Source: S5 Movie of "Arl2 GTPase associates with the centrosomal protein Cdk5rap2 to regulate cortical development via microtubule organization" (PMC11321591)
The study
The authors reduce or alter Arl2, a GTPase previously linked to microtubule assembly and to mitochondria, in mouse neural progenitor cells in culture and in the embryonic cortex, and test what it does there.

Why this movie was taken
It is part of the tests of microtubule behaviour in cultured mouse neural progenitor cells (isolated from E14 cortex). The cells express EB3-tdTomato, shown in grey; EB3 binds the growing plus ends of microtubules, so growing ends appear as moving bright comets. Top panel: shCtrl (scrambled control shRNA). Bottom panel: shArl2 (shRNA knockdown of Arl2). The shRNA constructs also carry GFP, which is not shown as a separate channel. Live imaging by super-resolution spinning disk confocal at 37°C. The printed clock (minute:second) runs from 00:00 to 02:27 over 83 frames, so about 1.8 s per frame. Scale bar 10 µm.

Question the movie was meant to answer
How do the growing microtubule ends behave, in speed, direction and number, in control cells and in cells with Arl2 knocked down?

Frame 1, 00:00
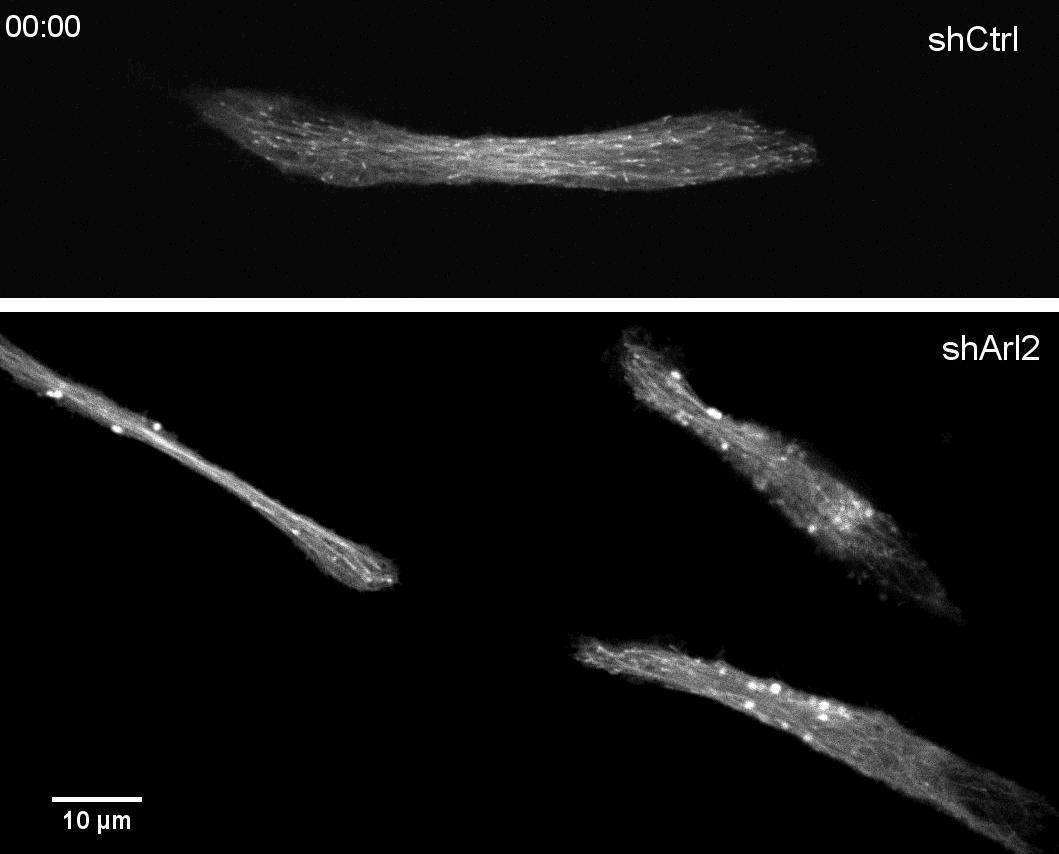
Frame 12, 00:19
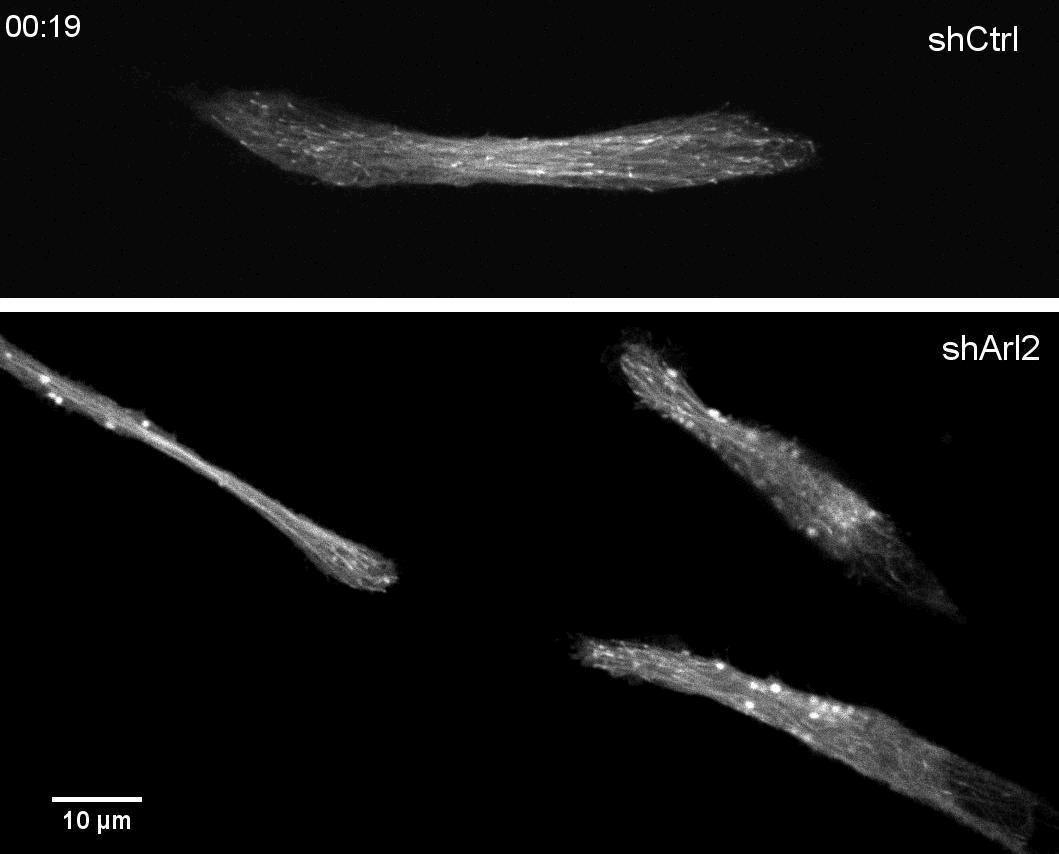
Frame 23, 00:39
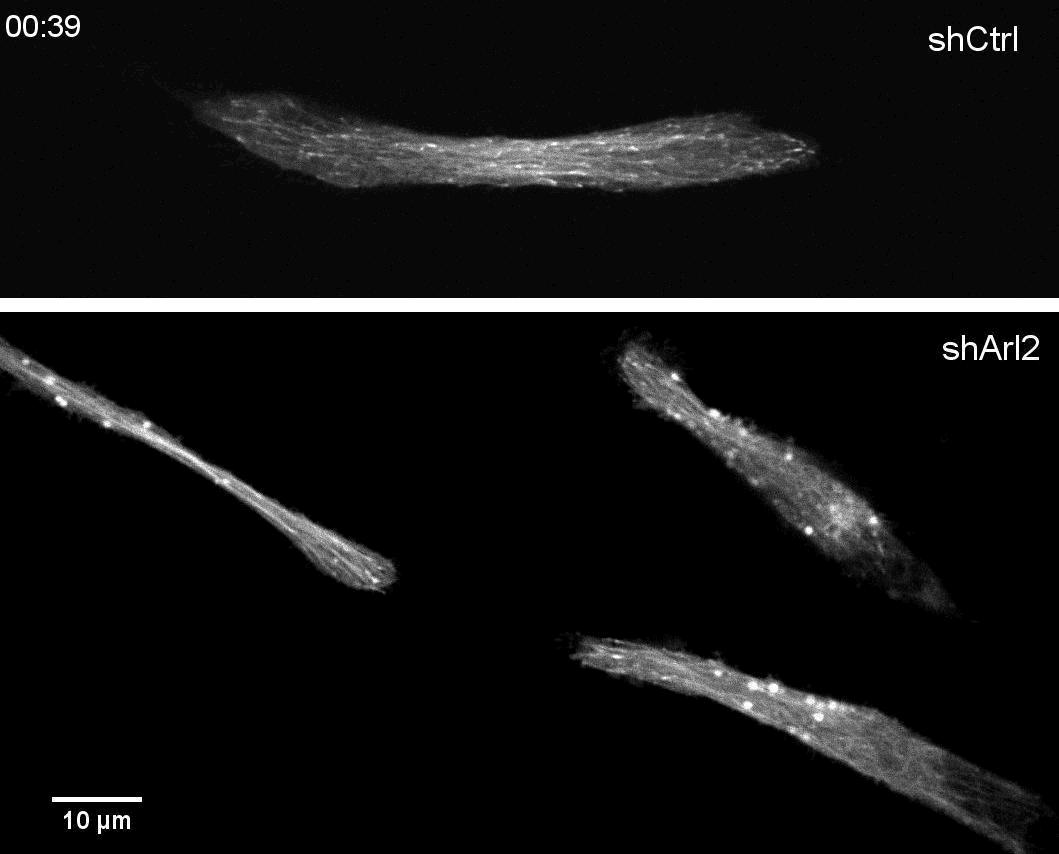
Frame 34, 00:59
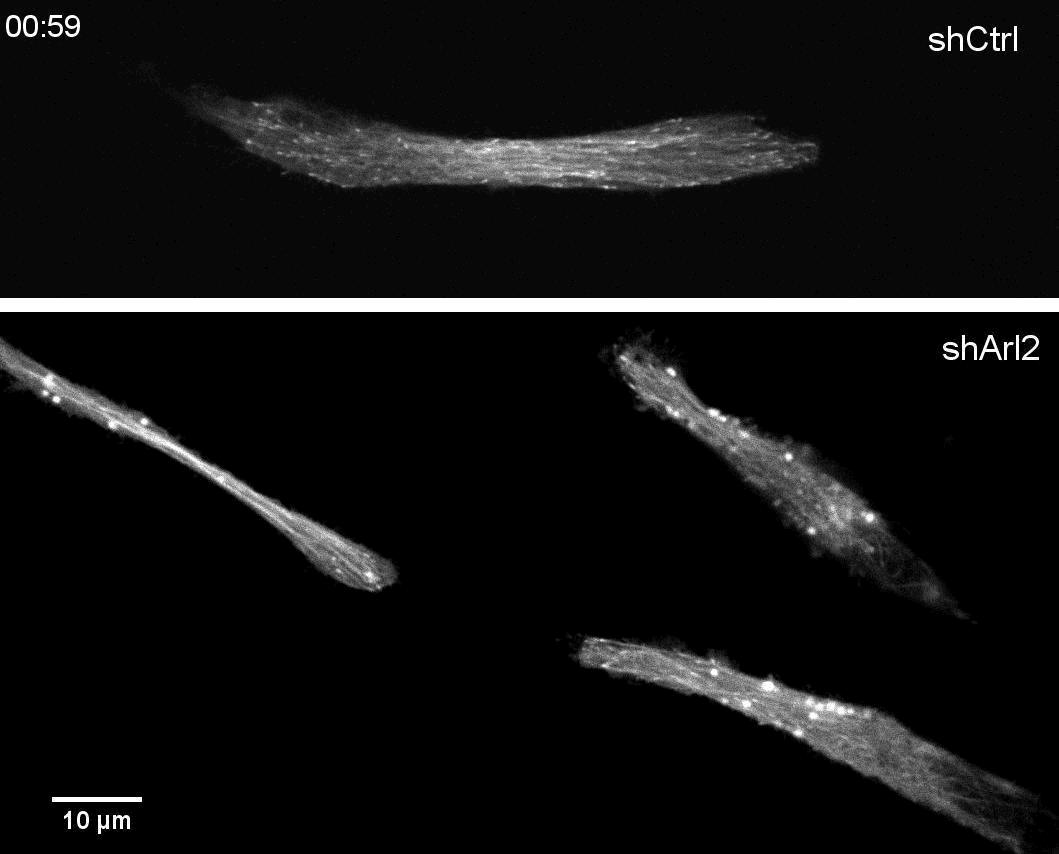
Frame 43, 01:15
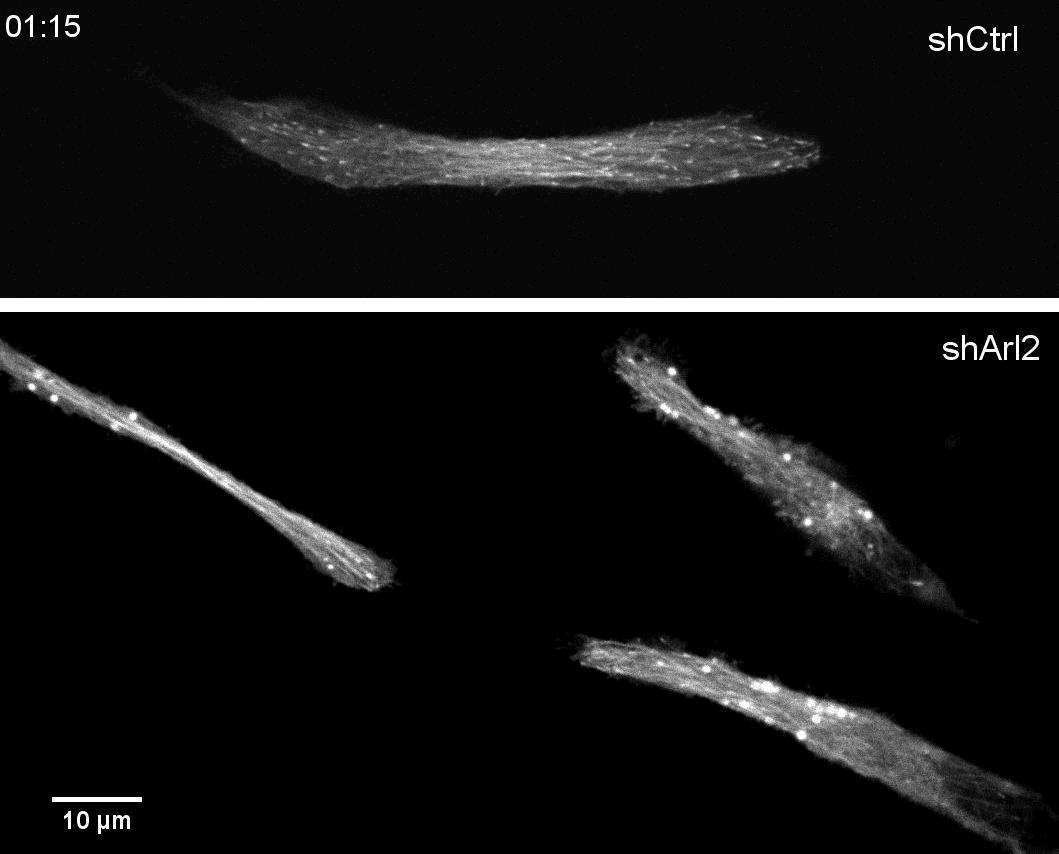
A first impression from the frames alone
Plus-end growth slows to about half or less while outward polarity is kept. Seen: comet rates of about 0.1 to 0.2 µm/s in all three knockdown cells and about 0.3 µm/s in the control, mainly outward in both and stable across the recording. Known: Arl2 works with tubulin cofactors and also acts at mitochondria. Inference: Arl2 loss affects elongation rather than array orientation. Fewer polymerisable dimers, less GTP/ATP, or a changed set of plus-end proteins could all do this. Only one control cell is shown.

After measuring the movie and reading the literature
Microtubule growth slows in cells lacking Arl2
In 3 of 3 Arl2-knockdown cells, microtubule tips near one end of the cell grow outward at about 0.17 micrometres per second against about 0.31 in the only control cell, a slowing the source paper already reports, with a smaller average drop.

What this movie cannot settle comes first: it has one control cell, three knockdown cells from one field, no rescue, no EB3 matching and no measure of tubulin or ATP.

Microtubules lengthen at their plus ends, which EB3 marks as moving comets. In 3 of 3 knockdown cells comets are slower than in the control: medians 0.17, 0.15 and 0.17 µm/s against 0.31. Comparing only outward comets within 15 µm of a tip gives 0.178, 0.169 and 0.171 against 0.315 and 0.302 at the two control ends. A track-free correlation separates them too. Artificial comets planted in all four cells came back at their true speeds, with similar recovery in each. After removing bright blobs, 68 of 78 knockdown tracks and 320 of 345 control tracks run outward. So slower, mainly outward growth is seen. It is seen in the processes only: the wide parts of two knockdown cells gave no usable flow, and speeds overlap, with 8-19% of knockdown tracks above 0.25 µm/s.

Is Arl2 loss the cause? Probably, mainly on the paper's own replicates. Two of two mutant cells (Q70L, T30N) are also slow in the EB3-GFP movie, but its wild-type Arl2 cell is somewhat slow, and its vector cell is only 0.17-0.19. That shows how far one control cell can mislead. Brighter EB3 in knockdown cells and an unprinted second frame interval could enlarge the difference. Comets keep nearly their control length, which suits a timing mismatch as well as any biology.

The paper already reports this slowing, citing this movie. Its anterograde drop is 17% (0.092 to 0.076); this movie shows about 43%. Its speeds are also two to three times lower than the movie gives by its own clock and bar; the reason is unknown. Its P values count comets, and anterograde density is P=0.0568 in the figure. These are cautions on quantification and do not reverse the direction.

The first reader's "elongation rather than orientation" is partly supported: speed changes and tip polarity is kept, but the paper also reports fewer comets, and I did not measure number reliably. Tubulin supply is a reasonable inference from Arl2's chaperone role, though a yeast Arl2 mutant showed longer pauses and unchanged assembly rates. K71R data argue against mitochondrial fragmentation. The listed causes stay untested.

Verdict: real in this movie and already published; low interest.

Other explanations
1. Higher EB3 level/lattice binding exaggerates the slowing. For: starting intensity 78-100 in KD against 77 in control, rising to 91-125; saturated blobs. Against: KD2, about as bright as control on the printed scale, is just as slow; but display scaling is unknown, so this is weak. 0.35 as a contributor.

2. Unequal frame interval or scale; one clock and one scale bar serve two panels. For timing: average comet length is 5.08 px in KD3 and control, 4.7 in KD1 and KD2, although KD comets are about half as fast. Against scale: similar comet widths. The true interval of the KD panel cannot be checked. 0.15 timing, 0.05 scale.

3. Cell-to-cell variation. For: the vector cell in the EB3-GFP movie runs at the KD speed of this movie. Against: 3 of 3 KD cells agree; published n=3. 0.12 as sole cause.

4. ATP/mitochondria. Against: K71R fragments mitochondria without reducing microtubule regrowth; no obvious mitochondrial change in KD brain. K71R comet speed and ATP were not found. 0.1.

5. Loss of centrosomal Cdk5rap2/gamma-tubulin. Fits fewer ends and poor regrowth better than slower elongation; inference. 0.2 as a contributor.

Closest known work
Nearest: PMC11321591 (source; opened). Same cells, knockdown and result, citing this movie. Differs in average drop (17% against about 43% here) and absolute speed. Nothing biological is left as new.

PMC4574351 (opened in passages): GTP-locked yeast Arl2 (cin4-Q73L) alters microtubule dynamics; the discussion says polymerisation rate falls, but Table 6 gives assembly rates of 1.4 (wild type), 1.4 and 1.5 µm/min, with longer pauses and fewer rescues. Different organism and a mutant, no clear slower growth.

PMC9818799 (searched inside, no hit for comets or growth rate; abstract): Arl2 loss disrupts retinal microtubules, read as a tubulin-neogenesis defect.

PMC8284659 (abstract only): Eb1, Msps and Tau promote axonal polymerisation; not Arl2.

PMC9641617 (abstract only): lower TBCB affects astrocyte plus-end growth via EB1/EB3; different cofactor.

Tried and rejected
Tracker bias between conditions: rejected by planting comets in all four cells. Tip against soma sampling: rejected. Saturated blobs causing slow speeds: rejected, unsaturated KD medians 0.14-0.19. Blobs causing mixed direction in KD1: supported, 12/12 outward after their removal, though only 12 tracks remain. Repeated frames: none. Enlarged control panel: suggested by noise correlation, but compression blocks dominate and widths match. Progressive slowing: not consistent. Comet-number change: not claimed from my counts, since contrast differs between cells and only 16-28 of 60 planted comets are recovered.

